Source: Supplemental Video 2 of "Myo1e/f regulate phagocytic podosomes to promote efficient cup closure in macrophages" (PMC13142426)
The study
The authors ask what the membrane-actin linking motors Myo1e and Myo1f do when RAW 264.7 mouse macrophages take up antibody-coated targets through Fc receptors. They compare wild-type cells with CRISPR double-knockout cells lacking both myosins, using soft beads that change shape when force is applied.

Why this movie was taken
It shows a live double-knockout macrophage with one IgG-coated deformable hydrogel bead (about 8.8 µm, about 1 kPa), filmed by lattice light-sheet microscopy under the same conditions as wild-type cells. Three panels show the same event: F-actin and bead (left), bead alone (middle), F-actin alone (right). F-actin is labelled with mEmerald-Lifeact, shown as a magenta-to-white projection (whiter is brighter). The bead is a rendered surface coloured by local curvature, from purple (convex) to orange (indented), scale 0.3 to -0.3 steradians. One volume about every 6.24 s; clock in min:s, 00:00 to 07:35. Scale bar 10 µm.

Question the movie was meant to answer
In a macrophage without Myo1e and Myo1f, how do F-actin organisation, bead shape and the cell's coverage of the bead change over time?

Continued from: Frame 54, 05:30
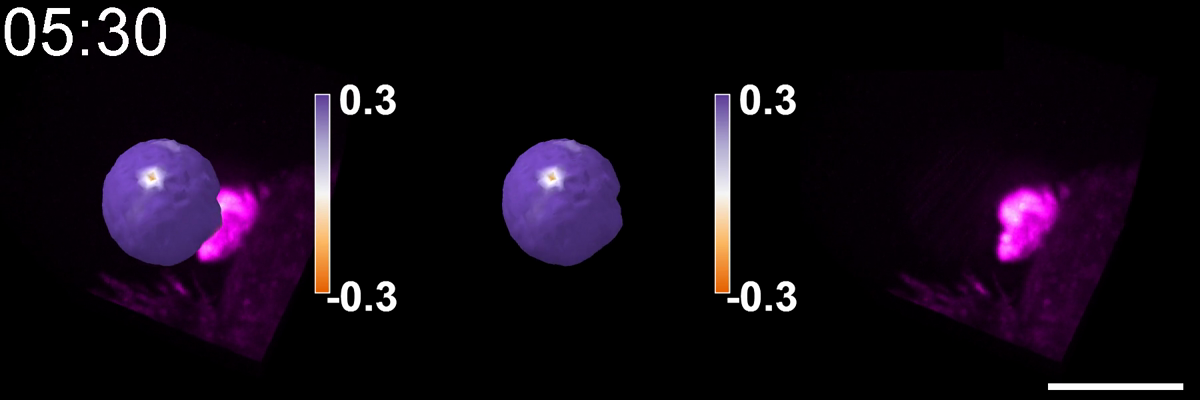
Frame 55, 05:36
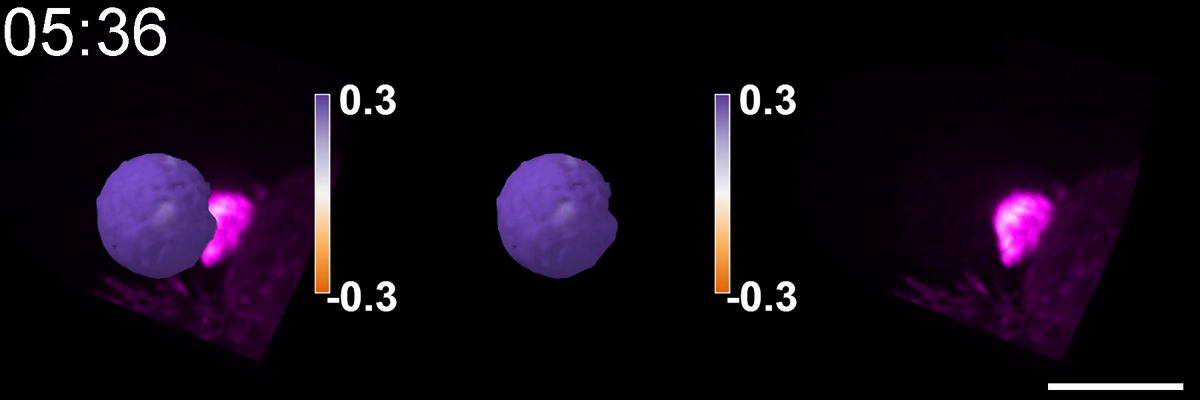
The macrophage's one-sided grip holds and tightens locally, even as the bead slides or rolls about 1 µm further along the contact toward the thin protrusions and slightly away from the cell. The notch on the cell-body side widens and deepens beside the F-actin and sets off the held cap more clearly, so squeezing there has probably not eased. It moves largely with the bead, which suggests that the cell is still gripping the gel there. The opposite side of the cap stays a nearly straight, slanted face with no clear second notch. Uneven surface reconstruction could exaggerate the deepening, so its persistence needs checking.

The F-actin stays in place and bright, but its two lobes merge into a smoother, compact teardrop tapering toward the protrusions. The network is probably consolidating at the contact, through contraction or new assembly, rather than extending along the bead, so coverage stays low. The sharp dimple of 05:30 vanishes, leaving only a faint pale patch, which supports reconstruction noise.

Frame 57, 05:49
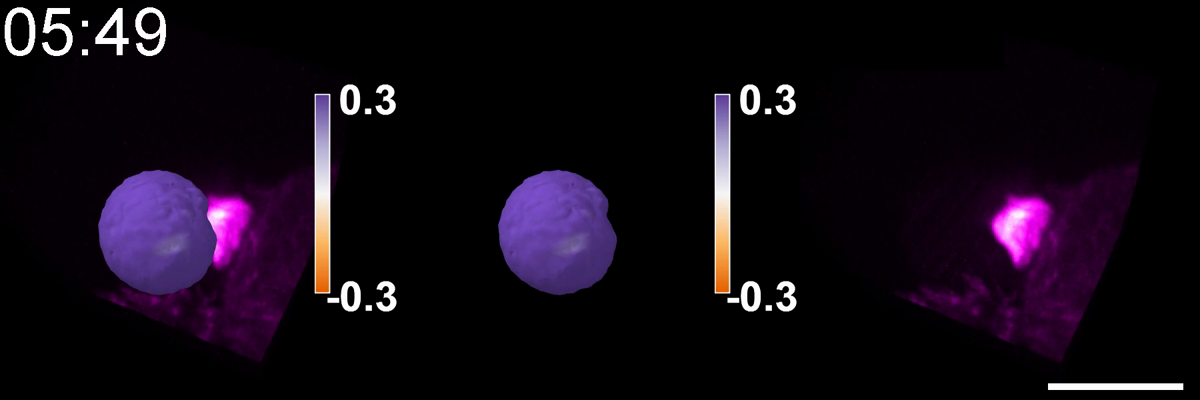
The macrophage keeps squeezing one spot while the bead slips past it, so the grip is not carrying the bead inward. The bead moves a little over 1 µm further along the contact toward the thin protrusions. The notch on the cell-body side, which had kept pace with the bead at 05:36, now shifts less than half as far and stays beside the nearly stationary F-actin. Fresh gel is therefore probably passing the squeezing site as the bead slides or rolls. The notch persists at 05:43, so its deepening was not a one-frame artefact, but by 05:49 it is smoother and shallower and the cap blunter. Local force may be easing, with rougher reconstruction having exaggerated its earlier sharpness.

F-actin stays bright and compact, but the teardrop becomes a wedge pointing toward the bead near the notch and cap. Assembly or contraction may be focused there, though projection hides its depth. No arms extend and coverage stays low. The near-flat patch on the bare surface jumps back and forth away from visible actin, which favours noise over rotation.

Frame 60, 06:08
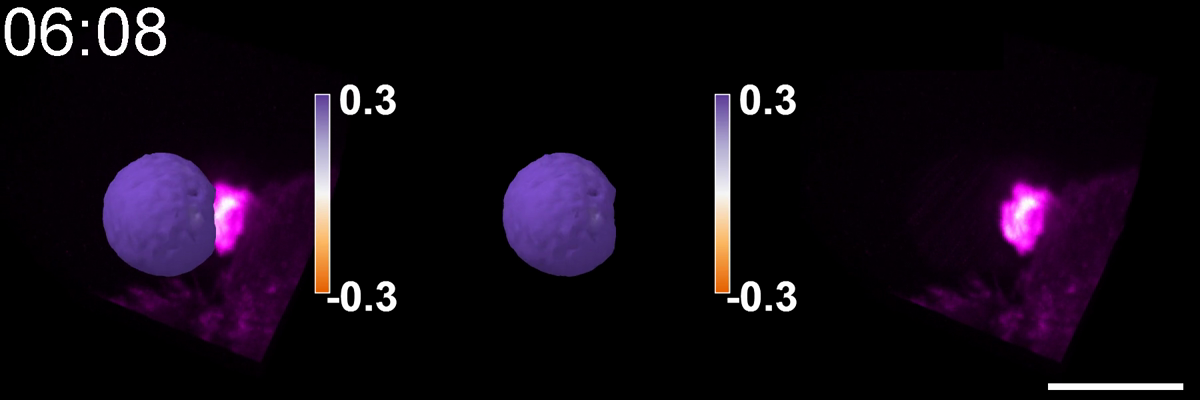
The macrophage's pinch flattens into a broader contact, and the bead stops sliding past it and is carried back the other way. The notch on the cell-body side becomes wider and shallower through 06:01. By 06:08 the held cap has merged into a nearly straight, slightly concave face against the F-actin. Local squeezing has therefore probably eased and spread into broad pressing or pulling, much as after the first failure, although bead rotation could also hide the notch.

The bead halts by 05:55, has begun to move back by 06:01, then shifts about 1 µm toward the cell-body end by 06:08. F-actin drifts the same way but only about half as far in that last step, while the surrounding cell stays put. Contact and bead are thus probably partly coupled mechanically, with the actin contracting or rebuilding on that side and the bead also slipping or rolling. The wedge loses its point and becomes a slightly narrower, still bright mass, without arms along the bead, so coverage stays low. The jumping pale patches on the bare surface are noise; the faint patch and pit beside the contact need checking.

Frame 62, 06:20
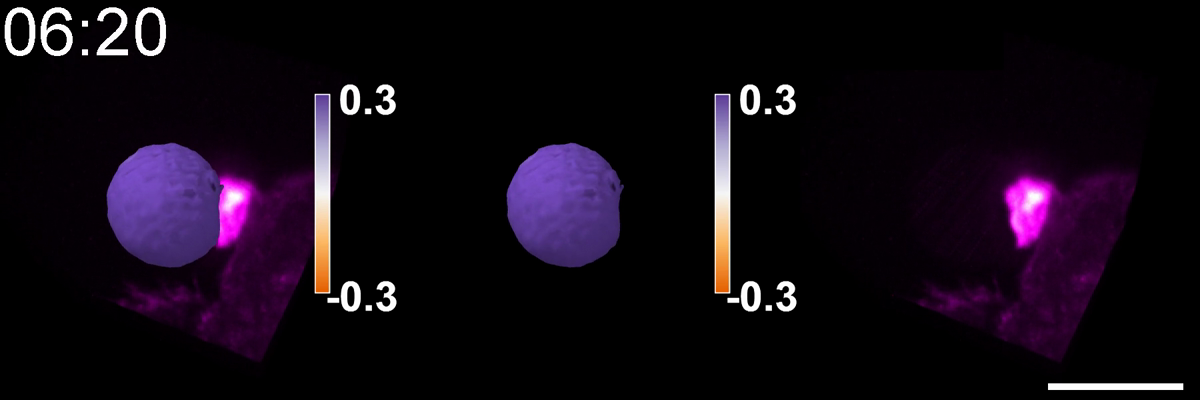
The macrophage keeps the bead on a broad, flat contact while contact and bead continue drifting back toward the cell-body end, so the cell is still repositioning the bead rather than engulfing it. The bead moves about 0.8 µm that way and slightly toward the cell, and the F-actin shifts in the same direction by nearly as much, about 0.7 µm, while the cell body stays put. This strengthens the mechanical coupling suggested at 06:08, with little slip or rolling now. The flat face persists and no neck re-forms, so any load is probably spread over the contact.

Lifeact signal becomes concentrated toward the cell-body end, and the opposite end tapers and stays dimmer. Assembly or contraction is probably biased to the leading side of this drift, which could pull the bead along, but no arms climb the gel and coverage stays low. The faint patch of 06:08 shifts and then vanishes, favouring noise. The pit remains near a corner that sharpens into a spike at the contact edge, perhaps locally pulled gel but more likely rough reconstruction.

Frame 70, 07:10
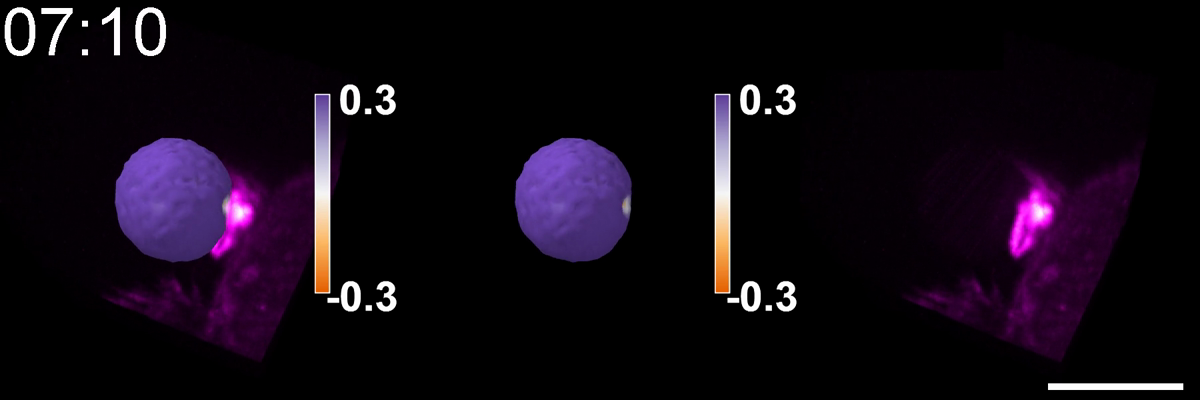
The macrophage turns its broad contact into a small dent at the bead's base while its actin opens into a loop, so it is reorganising a cup rather than engulfing. The contact face becomes visibly concave by 06:39. By 07:04 the near-flat to slightly negative patch narrows to a spot beside the densest F-actin, while the outline around it rounds out. Load has probably eased across most of the contact but stays focused there, as local actin pushing would do, although bead rotation could also bring a hidden dent into view. The spike and pit of 06:20 vanish at once, confirming rough reconstruction.

The solid F-actin mass thins into an elongated loop with a dim centre and a bright knot at the cell-body end. Its total Lifeact signal falls by about a quarter while the rest of the cell does not dim, so this is probably net loss of F-actin, not just redistribution or bleaching, and it supports a ring seen obliquely with local clearing inside it. Its other end extends slightly along the contact, and faint wisps spread from the knot. The bead moves roughly 0.6 µm toward the cell, yet its overlap with the F-actin does not grow, and most of it stays bare. The 06:45 dimple on bare gel is one-frame noise.

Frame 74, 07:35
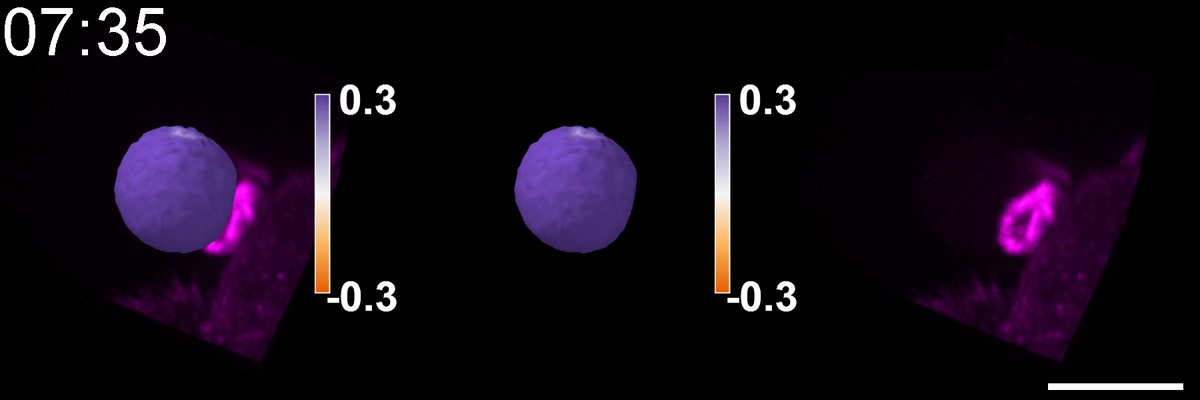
The macrophage spreads its concentrated F-actin knot into an open ring at the bead's base, the clearest cup-like organisation since the first slip, but ends the movie without engulfing the bead. The knot fades and its dent disappears by 07:23, leaving a gently flattened contact face. Their loss together fits focal actin pushing that eased. However, the bead also shifts about 0.8 µm toward the cell-body end by then, so rotation could have hidden the dent.

The ring's dim centre enlarges and persists, strengthening the case for clearing or redistribution inside it. Its end nearer the protrusions widens beneath the bead while the knot fades and the total Lifeact signal stays about level, so F-actin is probably moving or turning over from knot to rim rather than accumulating. The bead stays nearly still after 07:23, so the widening is not simply bead movement. The ring remains confined to the base, so most of the bead is bare. Over the movie this knockout cell squeezes and rebuilds actin repeatedly without sustained advance; attributing that to myosin loss needs the wild-type comparison. The pale patch at 07:35, away from actin, is probably noise.

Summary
In Fc-receptor phagocytosis, IgG-bound receptors drive local actin assembly that pushes membrane around the target. This macrophage, lacking Myo1e and Myo1f, begins with a dense F-actin ring on one side of the bead. From 00:24 the cup squeezes at its rim, and from 01:33 to 01:58 it pinches a neck, narrowing to about 4.6 µm, strong enough to indent the gel. The held lobe then vanishes by 02:11 as the bead rounds up, so the gel probably slipped out elastically. The cell keeps an actin-rich contact, flat by 02:36, which lengthens at both ends from 02:48 to about 03:38. It then forms a second shallow cup that squeezes weakly from 03:57 to 04:59. From 05:05 the grip slips and becomes one-sided, and the bead slides or rolls along the contact until 05:49. It then drifts back with the actin from 06:01. By 07:35 the actin is an open ring at the base of a nearly spherical bead, most of which is still bare. Displayed Lifeact signal at the contact falls by more than half over the movie while the rest of the cell stays similar, so F-actin there is probably lost, not bleached.

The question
Partly answered. Coverage never advances steadily: the held lobe reaches only about a fifth of the visible bead, coverage falls by 02:11, and uptake is incomplete at 07:35. F-actin stays concentrated at the contact but cycles between ring or cup, compact bar or mass (02:11, 05:36) and ring again (07:35). The bead is pinched strongly at 01:33–01:58, more weakly around 04:47, and is almost round at the end. One projected view hides the far side and the depth of the ring, and single-frame dimples are unreliable. The bead's projected area also grows by about a quarter; elastic recovery, hydrogel swelling and movement in depth cannot be separated. Two wild-type movies of the study limit the inference: in one, an actin ring climbs and closes over a bead in about four minutes; in the other, a cell pinches its bead, releases it, rebuilds a ring and then engulfs it. Squeezing and release are therefore not unique to the knockout, and one knockout cell cannot show that myosin loss causes the failure. Primary macrophages lacking both myosins do make clumped actin cups and take up targets less efficiently (PMC6425032).

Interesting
1. The cell squeezes the bead but loses it, strongly at 02:04–02:11 and weakly around 05:12. Constricting below the equator may eject soft targets when membrane advance lags; RAW macrophages are known to "pop" soft beads in about 24% of events, far less often with stiffer beads (PMC8585483). I am fairly confident of the first slip, less of its cause. Test: compare release frequency, cup position and traction in many wild-type and knockout cells, with myosin II or Arp2/3 inhibited and bead stiffness varied.

2. The bead slides or rolls along the contact at 05:18–05:49, then drifts back from 06:01; by 06:20 the F-actin moves nearly as far as the bead. Adhesion may be slipping and then re-engaging. I am confident of the motion, but not of slip versus rolling. Test: attach fiducial marks to beads and image receptors or integrins with actin and membrane.

3. F-actin opens into a ring at 07:10–07:35 without climbing the bead, much as at 00:00. Central clearing may be separable from engulfment. I am moderately confident, since projection could mislead. Test: inspect the full volumes alongside a membrane marker and PI3K-product reporter, with PI3K inhibited.

